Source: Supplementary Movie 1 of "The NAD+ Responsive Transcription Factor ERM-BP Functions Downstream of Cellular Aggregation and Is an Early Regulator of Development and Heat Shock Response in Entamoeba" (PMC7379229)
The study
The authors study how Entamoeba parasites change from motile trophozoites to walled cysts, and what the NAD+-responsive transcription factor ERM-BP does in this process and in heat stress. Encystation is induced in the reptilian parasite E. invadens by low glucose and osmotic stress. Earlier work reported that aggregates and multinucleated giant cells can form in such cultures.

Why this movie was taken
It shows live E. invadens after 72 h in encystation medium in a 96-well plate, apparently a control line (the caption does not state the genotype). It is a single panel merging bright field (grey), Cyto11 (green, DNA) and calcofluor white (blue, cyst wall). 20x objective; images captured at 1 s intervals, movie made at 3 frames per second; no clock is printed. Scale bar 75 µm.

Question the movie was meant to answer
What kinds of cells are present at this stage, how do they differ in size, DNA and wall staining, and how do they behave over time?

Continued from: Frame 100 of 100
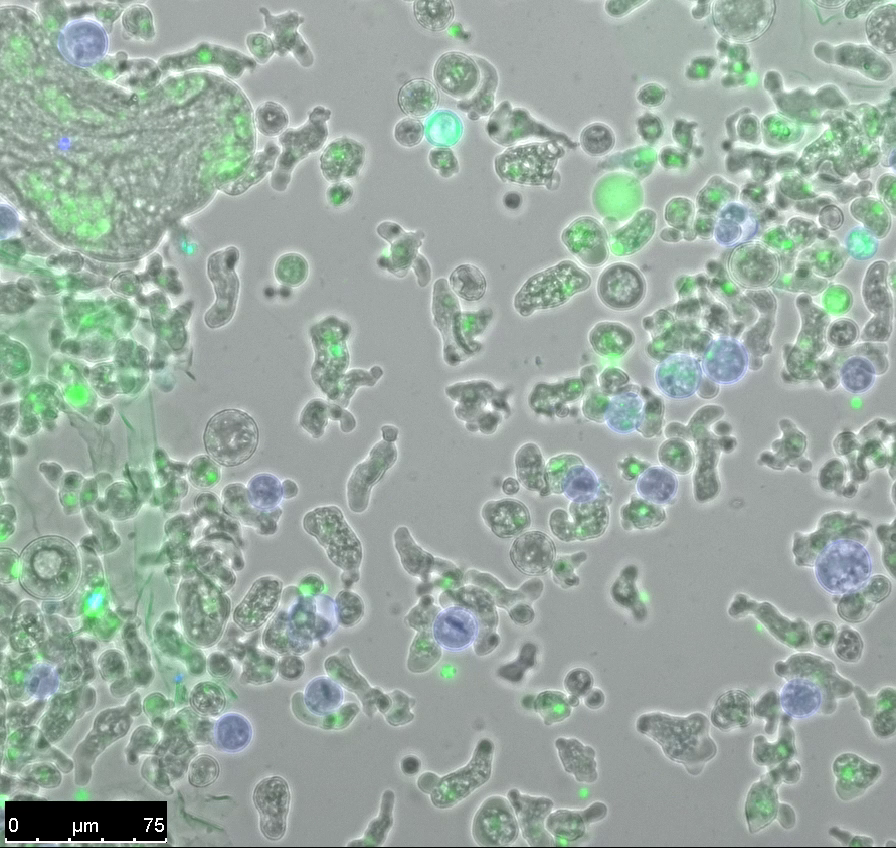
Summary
After 72 h in encystation medium, this *E. invadens* culture holds both committed and uncommitted cells. Walled cysts, motile unwalled amoebae, round unwalled cells and one giant cell share the field. The giant advances in a rhythm: broad lobes of about 10–25 µm open within 1–3 s, roughly every 6 s (about 4–8 s apart), and the cell stalls in between. Other cells do not share this beat. Actomyosin contraction probably drives cytoplasm through a locally weakened cortex. The rear withdraws throughout: a particle tethered to the tail moves about 210 µm in 99 s, near 2 µm/s, covering 15–27 µm in every 10 s. At about 60 s expansion shifts toward the upper flank, and by about 73 s the front leaves the view. Small amoebae extend, retract and branch on their own cycles, while intact cysts stay round and are moved passively. From about 42 s the cell inside one calcofluor-positive shell withdraws; the shell stands nearly empty at about 53 s and again at 67 s, and is refilled by about 90 s. Recording faults around 77–80 s and 94–97 s hide some motion; in the second, the Cyto11 signal is a replay from about 82–83 s. No fusion, division or completed encystation is seen.

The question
The movie answers this partly. Intact cysts are round, calcofluor-positive, roughly 15–28 µm across and passive, and most show weak Cyto11, although a few stain strongly. Calcofluor also marks at least two open shells that amoebae enter or leave. Most small amoebae lack a wall, often show a compact Cyto11 spot, and crawl. Round unwalled cells are mixed; one, evenly stained, doubles its Cyto11 signal over the movie without changing size, probably because it is dying. The giant, about 120–140 µm long, lacks a wall and is motile. Its patches contain at least some 60–70 rounded bodies of 4–5 µm in the part in view, probably nuclei. Frames 1, 45, 90 and 100 show these classes and the giant's travel; frames 34, 54, 68 and 91 show the shell full, emptied, empty again and refilled. Full nuclear number, the giant's origin or fate, and genotype effects are not shown; other work finds that such giants form by repeated trophozoite fusion (PMC6079502).

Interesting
First, the giant's bursts are nearly periodic and its rear keeps pace. About 2 µm/s exceeds the 0.15 µm/s reported for such giants in free medium and 0.66 µm/s under compression (PMC6079502), if the stated 1 s interval is right. Tension may build and release as a mechanical oscillator, with crowding giving traction. I am confident of the rhythm, not of its cause. Myosin II inhibition and controlled chamber height, with a cortical actin marker, would test this.

Second, a calcofluor shell empties and refills while keeping its round outline. Walls open on one side are known from this species, even without drug treatment (PMC8552601), so amoebae probably shelter in, or never sealed, such walls; whether the same cell returns is unknown. Counting calcofluor-positive cells could therefore overestimate cysts. Cell-specific labels from wall onset, then detergent resistance, would separate these cases.

Third, the giant's DNA-rich bodies stay grouped but the groups move at different speeds, and new lobes hold little Cyto11. Clustered nuclei may be tethered or too bulky for the fast stream. In the paper's companion movie, giants also carry packed clusters of rounded bodies, which supports nuclei, though ingested DNA is possible. A nuclear-envelope marker in 3D would test this. The Cyto11-stained sheet, which stays anchored but flexes and changes its folds as cells push on it, is probably extracellular DNA; DNase would test that and whether it steers the giant.

